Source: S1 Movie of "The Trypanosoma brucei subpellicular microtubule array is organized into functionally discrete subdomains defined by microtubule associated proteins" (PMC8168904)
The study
The authors examine proteins associated with the subpellicular array, the single layer of microtubules under the plasma membrane that shapes the trypanosome cell. Among them are PAVE1 and PAVE2, which they co-express in E. coli and purify together (the "PAVE complex") for tests outside the cell.

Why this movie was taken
It is a cell-free test of the purified proteins with microtubules. Taxol-stabilized bovine brain microtubules labelled with Cy5 (shown in magenta) were attached to the surface of a PEGylated flow cell with rigor-like kinesin, and unbound microtubules were washed away. PAVE complex at 5 nM, carrying mNeonGreen on PAVE1 (shown in green), was then added and imaging by TIRF microscopy began immediately. There is one two-colour panel, with an image every 10 s for 20 min, played at 10 frames per second. There is no printed clock or scale bar. The colour assignment is inferred from the fluorophores and the frames.

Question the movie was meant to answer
How does the green signal behave relative to the microtubules after the protein is added, in position, extent and brightness over time?

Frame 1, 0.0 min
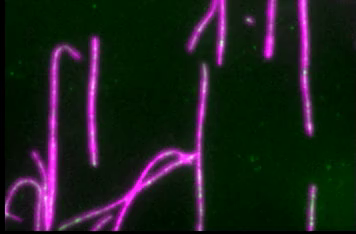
In trypanosomes, a single layer of cross-linked microtubules under the plasma membrane shapes the cell, and earlier work placed PAVE1 in the array at the tapered posterior end, where it helps maintain that shape. This assay strips the system down to purified PAVE1-PAVE2 complex and bovine brain microtubules, so any binding needs no other trypanosome protein, membrane or tubulin. Taxol keeps the microtubules from growing or shrinking, and rigor-like kinesin pins them to the glass. Changes in PAVE1-mNeonGreen should therefore report the complex arriving, leaving or moving along the lattice, rather than polymer turnover.

At this first time point the complex has already begun to bind, but sparsely: PAVE1 signal forms small spots and short stretches along the microtubules, with long intervals between them where tubulin dominates. Spots lie along the shafts as well as near a few ends, so binding is not confined to tips. Only scattered faint specks sit on the passivated glass, which suggests a preference for microtubules. The patchiness probably reflects the first chance landings at 5 nM, though favoured lattice sites are possible. Whether these patches stay put, lengthen or brighten should distinguish independent binding from binding that recruits more complex next to itself.

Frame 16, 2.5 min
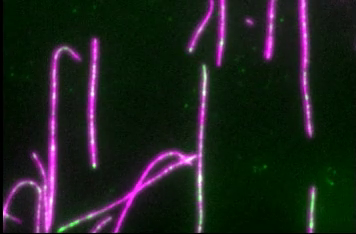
PAVE complex is accumulating on the lattice faster than it leaves: PAVE1 signal averaged along the microtubules rises by about half over these 2.5 min, and much of the gain falls where complex already sat. Below the junction on the long central microtubule, spots present early brighten in place and by about 1.3 min form patches that hold position through 2.5 min. The complex therefore seems to dwell for a minute or more there, with no obvious sliding. Not every landing lasts: an early spot on the lower strand of the looped pair fades within a minute, through dissociation or bleaching.

Loading is gradual and uneven. Just above the junction, PAVE1 roughly doubles along a whole stretch at once, while the lattice immediately beyond it gains little. A boundary is thus already forming by 1-2 min, although strong tubulin signal hides it in the overlay. PAVE1 also dominates at one end of the central microtubule, along the short lone one and at the end of the oblique one, while the strand crossing stays poor in it. One isolated microtubule brightens at a single tip, perhaps reflecting polarity or exposed lattice. Even filling between fixed limits favours differences in the lattice, though local recruitment could help. The glass gains little, strengthening the case for microtubule preference.

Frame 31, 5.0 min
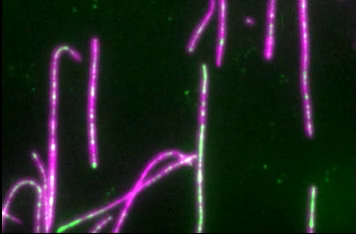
The PAVE complex is turning some patches into near-continuous coats, and PAVE1 signal on the lattice as a whole reaches its maximum at about 4 to 5 min. On the central microtubule, the stretch just above the junction already held about half its eventual PAVE1 at 2.5 min. It then brightens sharply along its length within the next 10-20 s, fills in by 3.7 min, and changes slowly afterwards. Its far edge stays abrupt and fixed, with separate spots beyond it, one of them newly bright from about 3.2 min. The stretch fills within limits rather than spreading along the lattice.

A moving front would have favoured simple neighbour-to-neighbour recruitment. A fixed edge suggests that the lattice itself also matters, perhaps through a local change in structure or accessibility. Tubulin signal at 0.0 min was about a third weaker in this stretch than just beyond the edge, so the edge coincides with a step in the polymer as well as in bound complex.

The oblique microtubule's end and the short lone one become more continuously coated, whereas the single bright tip persists without extending up its shaft. The strand crossing remains poor in PAVE1, but the arched strand gains a patch beyond it from about 3.6 min. Spots on the lower looped strand mostly keep their positions, consistent with long dwell or balanced exchange.

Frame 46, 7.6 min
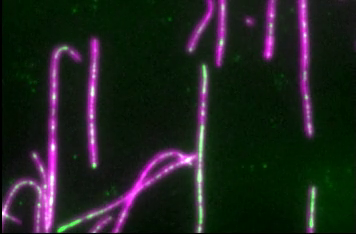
The PAVE complex has moved from rapid loading into a phase in which its pattern is largely kept and its total signal begins to slip, by about 4 per cent. On the central microtubule, the coated stretch above the junction keeps the same abrupt far edge, and the separate spots beyond it stay in register for the full 2.6 min, although the end of the coat nearest the junction dims at about 7.2 min. The single loaded tip also persists without spreading. A fixed boundary with complex presumably still in solution again argues against simple end-to-end growth of patches and favours local differences in the lattice.

Gains and losses occur at single spots. The arched strand of the looped pair gains faint spots at about 6.7 min, so sparse lattice can still take up complex, though weakly. On the long far-side microtubule, one part of a patch disappears between about 5.4 and 5.9 min while its neighbours remain, so some lattice-bound complex does leave or bleach.

Specks on bare glass are mixed. The bright one beside the central microtubule is gone by 7.6 min, but others hold their places throughout this interval. Dwell time alone therefore does not separate glass from lattice here. A largely static pattern cannot distinguish immobile complex from balanced exchange at the same sites.

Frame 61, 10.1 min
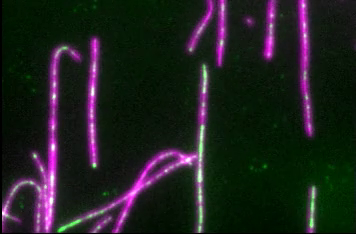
PAVE complex keeps its established pattern while net loading has stopped: total PAVE1 signal on the lattice falls by about 7 per cent over this interval, through bleaching, a focus change or slow loss. Through 10.1 min, the coated stretch of the central microtubule keeps its abrupt edge, most spots on the long and isolated microtubules stay in register, and the loaded tip neither extends nor disappears.

New complex can still bind. At about 9.5 min the strand crossing, poor in PAVE1 until now, gains a clear spot, and another appears nearby on the oblique microtubule. Both rise within about 10 s and persist, as expected for discrete landings. Complex has therefore not been fully depleted.

Large stretches remain sparse, so the slowdown does not mean the whole lattice is full. Favoured sites may be near their equilibrium occupancy at 5 nM, or photobleaching could mask slow additional loading. The lack of spreading or merging gives no sign of diffusion along the microtubule at this resolution.

On glass, a speck beside the isolated microtubule is seen at only one time point, 7.6 min, whereas others persist for minutes. The preference for microtubules therefore rests on density more than on dwell time.

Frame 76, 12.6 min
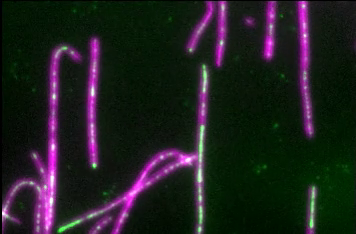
The PAVE complex largely holds its distribution while its total lattice signal slips by another 5 per cent or so. The arched strand of the looped pair keeps its row of spots and the strand crossing keeps the one it gained, but neither the arch as a whole nor the short lone microtubule gains net PAVE1. Any new landings are now too few to outweigh bleaching or loss.

Turnover does show at single sites. On the long far-side microtubule, one of the brightest spots weakens and then drops out by about 10.4 min. Weaker spots rise on either side of it at about 10.4 and 11.0 min, and one of these is gone again by 12.8 min. Complex can therefore leave part of the lattice within minutes and bind nearby, although 10 s sampling cannot tell a short slide from separate dissociation and landing.

The central coat keeps its abrupt edge and the loaded tip stays confined, even though some complex evidently remains able to bind. Independent landings at scattered sites are a likely explanation for the new spots; short-range recruitment could still build each one below the resolution limit. Such exchange involves a minority of sites, since most spots stay in register.

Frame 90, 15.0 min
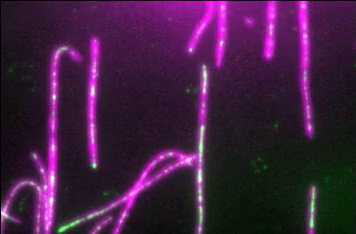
The PAVE complex keeps its established distribution while its total signal declines slowly, by about 8 per cent over this interval, with no clear net loading. On the central microtubule, the coat above the junction retains its abrupt edge and the patch at the free end stays separate from it. The few spots between them hold position without merging, though one loses about half its signal at about 14.6 min. The loaded tip of the isolated microtubule also remains confined. After 15 min, these boundaries look like lasting differences in how well the lattice binds or retains the complex, rather than fronts caught in mid-spread. The slow decline could be bleaching or gradual loss, with focus also softer for part of the time.

Some complex is probably still in solution: a speck lands on bare glass beside the central microtubule by 14.1 min, peaks at 14.6 min and is still present at 15.0 min, though it could be an aggregate. That makes complete depletion less likely, but does not show exchange on the microtubules. The apparent shift toward tubulin at 15.0 min comes with a diffuse Cy5 background rise, so it should not itself be read as PAVE1 dissociating.

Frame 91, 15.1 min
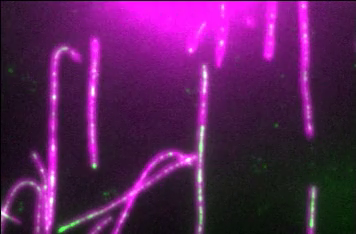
The PAVE complex did not visibly redistribute in these 10 s, as expected if it dwells on the lattice for minutes or exchanges evenly at the same sites. On the central microtubule, the coat above the junction keeps its edge, and the free-end patch and the spots between stay in register. The loaded tip of the isolated microtubule is also unchanged.

The Cy5 glow that began by 15.0 min surges, but it spreads over bare glass as well as lattice and the microtubules neither move nor lengthen. It is therefore not new polymer; labelled material drifting out of focus above the surface is one guess. PAVE1 spots within the glow stay in place, though their paler look there cannot be used to judge how much complex is bound.

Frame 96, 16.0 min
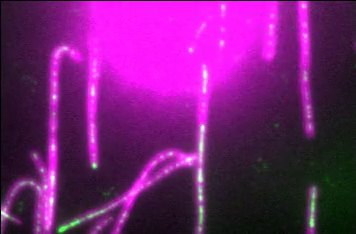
The PAVE complex keeps its binding pattern for almost another minute, with no net gain, loss or sliding that stands out from flicker. The central coat above the junction, the free-end patch and the spots between them stay in register, and the isolated microtubule's loaded tip remains confined. Long-lived binding or balanced exchange at fixed sites still explains this equally well.

Signal on bare glass fluctuates more: one speck far from any microtubule is gone by 15.3 min, and one beside the central microtubule dims before the glow reaches it, while another persists. Bleaching, blinking or defocus could dim a particle that is still attached, so this says little about how strongly glass retains the complex.

The Cy5 glow shrinks slightly, returns, then expands abruptly by 16.0 min, which fits drifting out-of-focus labelled material better than assembly on the surface. It swamps the tubulin signal, but PAVE1 spots remain in place within it, so the complex has not been displaced there.

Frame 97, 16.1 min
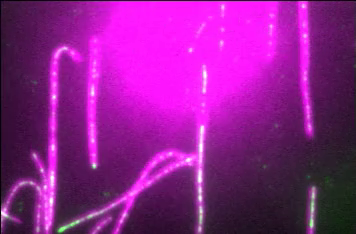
The PAVE complex does not measurably rearrange in these 10 s. On the central microtubule, the coat above the junction, the sparse spots beyond it and the free-end patch keep their positions, and the isolated microtubule's tip stays loaded. Such a short interval adds little about exchange, but it shows no sliding or sudden release.

The Cy5 glow does move: it withdraws from the upper part of the isolated microtubule while advancing over the central one and the end of a neighbour on the far side. The uncovered lattice reappears in the same place with its PAVE1 spots, so the tubulin was masked there, not remodelled. This shift strengthens the guess that labelled material is drifting above the surface. The central coat looks paler as Cy5 background rises around it, which need not mean that PAVE1 has been lost.

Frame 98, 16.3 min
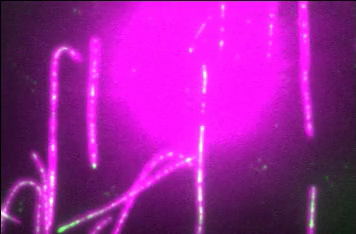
The PAVE complex keeps its distribution over these 10 s, with no resolvable sliding, spreading or release. The glow now covers the central microtubule almost to the junction, but the coat, the sparse spots beyond its edge and the free-end patch stay in register.

The glow also gives a useful check. I noted earlier that weak tubulin signal might exaggerate PAVE1's dominance in the coated stretch. Here Cy5 is nearly uniform and apparently saturated on both sides of the coat's edge, yet the PAVE1 signal still drops abruptly there. The boundary therefore reflects a real difference in bound complex, not just uneven tubulin labelling, although its cause remains unknown.

The glow recedes slightly near the isolated microtubule while advancing toward the junction, without shifting either lattice. This again fits labelled material drifting above the surface, while rigor kinesin keeps the microtubules anchored. Specks on glass change no more than flicker.

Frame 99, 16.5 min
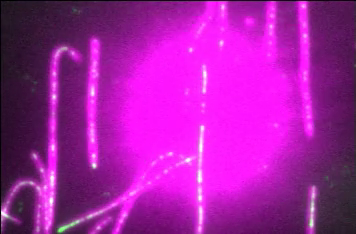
The PAVE complex stays put for another 10 s while the Cy5 glow moves past the junction. Near the field's upper edge, the microtubules it uncovers reappear on their old paths with their PAVE1 spots in register. Masking and unmasking without rearrangement again fits labelled material drifting above an anchored lattice.

The glow now extends the earlier check below the junction. Against nearly uniform, apparently saturated Cy5, PAVE1 on the central microtubule still alternates between dense patches and weaker intervals, including a paler stretch around the junction itself. Separate spots also remain on the looped strands beside it. This unevenness therefore reflects differences in bound complex rather than uneven tubulin signal, and it occurs within loaded stretches as well as at the coat's abrupt edge. Clustered binding or variable lattice sites could produce it; this interval cannot separate them.

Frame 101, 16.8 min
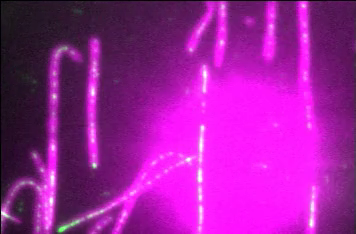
The PAVE complex holds its pattern for another 20 s while the Cy5 glow moves off the lattice on one side and onto it on the other. Three microtubule ends near the field's upper edge reappear in full, and the long microtubule on the far side is masked toward its end, yet PAVE1 spots stay in register on both. Tubulin that returns with its bound complex in place once more fits drifting labelled material and no change in the polymer.

The uncovered ends also show that tip loading is not a general rule. One carries a PAVE1 spot at its very end, but a neighbour's tubulin extends clearly past its last distinct spot, unlike the isolated microtubule's persistently loaded tip. An exposed end alone therefore does not guarantee strong binding. Polarity or end structure could explain the difference, but polarity is not marked here, and chance landings at 5 nM remain possible.

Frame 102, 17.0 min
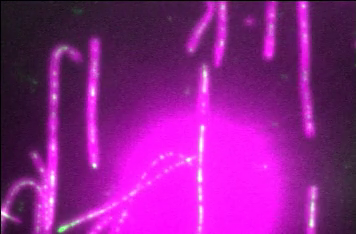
The PAVE complex again keeps most of its pattern over these 10 s, while the Cy5 glow pulls back quickly from the far side and from the free end of the central microtubule. The long far-side microtubule reappears on its old path with its spots in register. Its tubulin extends slightly past the last distinct spot, another end without a strongly loaded tip. One local change stands out: the upper part of a patch low on the isolated microtubule's shaft falls to about half, probably through loss or bleaching, although softer focus may exaggerate it.

Unmasking also shows what separates the loaded regions. On the central microtubule, tubulin runs continuously from the free-end patch toward the coat's edge, so most of that PAVE1-poor interval is intact polymer that binds little complex, not missing lattice. Across a short stretch of bare glass from the spotted far-side microtubule, the short lone one remains densely coated. Such close neighbours presumably meet the same free PAVE complex, so a concentration gradient is an unlikely cause. Differences in lattice structure or accessibility, or early chance seeding followed by local recruitment, remain possible.

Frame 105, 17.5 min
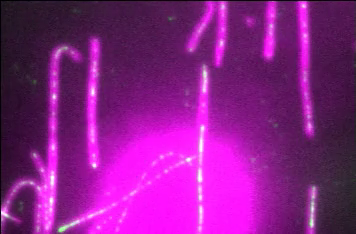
The PAVE complex keeps its lattice pattern over these 30 s, while signal on bare glass is less settled. Between the central microtubule and the far-side ones, a speck is joined by a neighbour at 17.1 min, appears mostly alone at 17.3 min, and by 17.5 min a brighter speck lies a short distance away with only a faint trace at the old position. This could be a weakly held particle shifting or separate complexes landing and leaving; 10 s sampling cannot tell. Either way, it fits weaker retention on glass, though some specks persist.

On the central microtubule, the coat's edge remains abrupt as the Cy5 glow retreats past it, so the boundary looks the same masked and unmasked. The glow first edges toward the far side, then withdraws and covers strands below the oblique microtubule, whose PAVE1 spots stay in register. The short lone microtubule looks richer in PAVE1 as Cy5 background falls, so this need not mean new binding.

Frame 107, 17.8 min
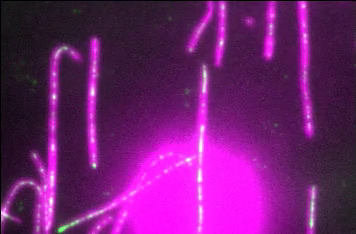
The PAVE complex keeps most of its lattice pattern over these 20 s, with no resolvable sliding or spreading. Along the looped pair, spots on the arch and on the lower strand stay in register as the Cy5 glow first swells slightly, then withdraws quickly from the arch's outer side. Strands below the oblique microtubule reappear on their old paths, again consistent with masking by drifting labelled material. On the isolated microtubule, the patch low on the shaft that had already weakened loses about a third more signal in its middle, so complex there is probably leaving or bleaching piece by piece. Its tip looks richer in PAVE1 only as Cy5 background falls, so this is not evidence of new loading.

On glass, the retreat leaves a faint speck pair just off the oblique microtubule, near where weak signal was already visible inside the glow. It has therefore probably lasted the interval rather than landed now. Between the central and far-side microtubules, the brighter speck of 17.5 min has dimmed to a pair of faint traces. Some of what I described as shifting or turnover there may be flicker, making it weak evidence for poor retention on glass.

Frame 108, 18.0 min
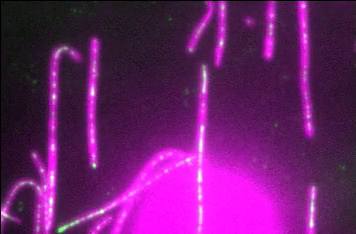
The PAVE complex keeps its pattern over this short interval, and the retreating Cy5 glow now shows what lies between the spots on the arched strand of the looped pair. Tubulin runs continuously along the arch, with PAVE1 spots in the same places as under the glow. The gaps are therefore intact polymer carrying little detectable complex, as on the PAVE1-poor interval of the central microtubule. After 18 min with PAVE complex, such sparse lattice suggests that local affinity or accessibility limits binding, although depletion of active complex could contribute.

On the oblique microtubule, one spot partway along the shaft brightens by about 60 per cent within 10 s. The rise is in PAVE1 signal itself, not only in contrast as Cy5 background falls, and it exceeds the spot's earlier flicker. A new arrival next to complex already bound there is the likeliest reading, which would mean that some complex can still bind after 18 min. The central coat keeps its edge above the junction, and the patches below it stay in register. Specks on glass brighten and dim without a clear trend.

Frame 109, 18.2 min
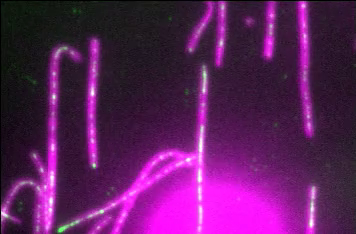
The PAVE complex keeps its pattern over these 10 s, and the retreating Cy5 glow now uncovers the lower strand of the looped pair. Tubulin runs continuously along it, and PAVE1 spots stay in the places they held under the glow, the strongest still near the junction. Sparse loading on this strand, as on the arch, therefore reflects intact polymer with little bound complex. Some spots farther along look less distinct, but the Cy5 signal around them has changed and the difference is within flicker, so this is not clear dissociation.

Below the junction, the central microtubule keeps its dense patches and weaker intervals as the background falls, so this unevenness is not created by the glow. The spot that brightened on the oblique microtubule at 18.0 min stays at nearly its new level, which favours a landing at an already occupied site over momentary fluctuation. Specks on glass again show no clear trend.

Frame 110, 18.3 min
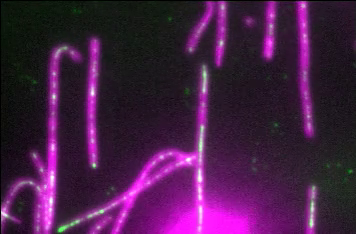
The PAVE complex holds its lattice pattern for another 10 s, and the retreating Cy5 glow now exposes the central microtubule just below the junction. As the surrounding background falls, tubulin can be followed continuously between the dense PAVE1 patches, so these weaker intervals, like those on the looped strands, are polymer with less bound complex rather than breaks. The patches keep the spacing they had under the glow, without sliding or merging. The coat above the junction looks richer in PAVE1, but its edge is unchanged and Cy5 has dropped around it, so this is not new loading.

On glass, a few specks stand out near the short lone microtubule where little was visible 10 s earlier, the brightest well away from any lattice. They could be complex or small aggregates landing from solution, which would suggest that free protein remains after 18 min, but one frame cannot exclude flicker. No comparable new spot stands out on the microtubules.

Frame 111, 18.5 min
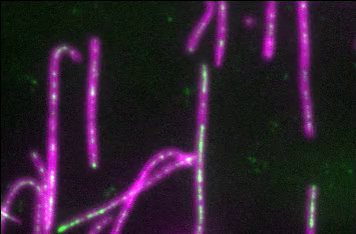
The PAVE complex keeps its lattice pattern over these 10 s, and the Cy5 glow is now almost gone, leaving the lower central microtubule exposed. Dense PAVE1 patches and weaker intervals there hold the positions they had under the glow, and tubulin is continuous between them. The polymer's path is unchanged, so the roughly 3.5 min glow left no visible growth, loss or displacement, as expected if labelled material only drifted past above the surface. The patches look richer in PAVE1 because Cy5 has fallen around them, so this is not new loading.

On glass, most of the specks I raised as possible landings near the short lone microtubule have faded, so flicker or very brief contact is likely for those. The brightest keeps its place at about half its signal, which fits a particle that has stayed attached. The mNeonGreen haze over the glass there is as strong as at the start of the movie and only becomes visible again as Cy5 background falls, so it reports no new arrival of complex. The neighbouring lattice gains no distinct new spot.

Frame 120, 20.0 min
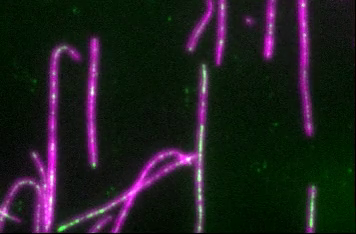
The PAVE complex ends the 20 min bound in the pattern it set up in the first few minutes, with no sliding and only a slight further fall in signal over this last 1.5 min. Sharper focus from 19.0 min separates the lower looped strand into spots again, so their indistinct look at 18.2 min was not clear dissociation. The central coat stays nearly continuous up to its fixed edge, while patches below the junction are split by weaker intervals. The isolated microtubule keeps its loaded tip, and the spot that brightened on the oblique microtubule at 18.0 min is still there, so that landing lasted. One spot on the arched strand beyond the crossing disappears at about 18.6 min and does not return.

The glass speck first seen at 18.3 min also keeps its place to the end, so some particles still settle late. The mNeonGreen haze is unchanged and cannot establish how much active complex remains.

Overall, the complex binds microtubules directly and loads patchily to a maximum near 4 to 5 min. Total lattice signal then falls by about a third while most spots stay in place, through bleaching, gradual loss or both. Local lattice differences plus short-range recruitment could explain the pattern. In the parasite, such retention might help PAVE maintain the posterior array, but bovine microtubules cannot show what positions it there.

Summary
In trypanosomes, cross-linked microtubules under the plasma membrane shape the cell, and earlier work placed PAVE1 and PAVE2 at the posterior, where losing either disrupts the tapered end [PMC10069784]. Here purified PAVE1-PAVE2 complex meets taxol-stabilized bovine microtubules held by rigor kinesin. At 0.0 min, the complex is already bound as sparse spots along shafts and near some ends. Spots brighten into patches, and a stretch of the central microtubule fills along its length, between fixed limits, into a near-continuous coat by about 3.7 min. Lattice signal peaks at 4 to 5 min, then falls by about a third by 20.0 min while most spots keep their places. Occasional spots still appear (strand crossing at 9.5 min, oblique microtubule at 18.0 min) or vanish. A drifting Cy5 glow masks tubulin from about 15.0 to 18.5 min without displacing bound PAVE1. In the paper's companion movie, with free complex washed out, most bound spots also kept their places for 20 min and dimmed by a similar fraction. Long dwell therefore explains the persistence better than fast exchange; bleaching may explain much of the decline.

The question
The movie answers this largely. Position: PAVE1-mNeonGreen lies on microtubules from 0.0 min, with sparse specks on glass, and patches neither visibly slide nor spread. Extent grows mainly in the first 4 min, as spots become patches and some patches coats; large stretches stay sparse, and later additions are single spots. Brightness averaged over the lattice rises about 1.8-fold to its peak, then declines steadily rather than staying level. The 16.3 min frame shows that the coat's edge is real, since PAVE1 drops there against uniform Cy5. Bleaching was not separated from dissociation, so true binding rates and cooperativity remain unresolved.

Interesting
1. The central and short lone microtubules, with weaker Cy5, carry about two or more times as much PAVE1 as the broad, bright ones in the mNeonGreen channel itself. Another weakly labelled one carries little, so label is not the whole story. Heavier labelling, bundling or a different lattice might hinder binding. Confidence is moderate for the difference, low for the cause. Varied labelling ratios and unlabelled microtubules would test it.

2. The central coat's edge emerges within 1 to 2 min and stays fixed to 20.0 min. At 0.0 min, Cy5 is already about a third weaker on the coated side. The persistence is well supported; a join, overlap or other change in the polymer at the edge is a guess. Correlative electron microscopy, plus washout and rebinding of complex, could show whether the same boundary returns.

3. The isolated microtubule keeps one loaded tip, which roughly doubles in PAVE1 by 5 min while its other end stays poor, and several other ends lack strong signal. Polarity or end structure might matter, but chance seeding is equally possible. Confidence is low. Polarity-marked microtubules, scored in large numbers, would test it.

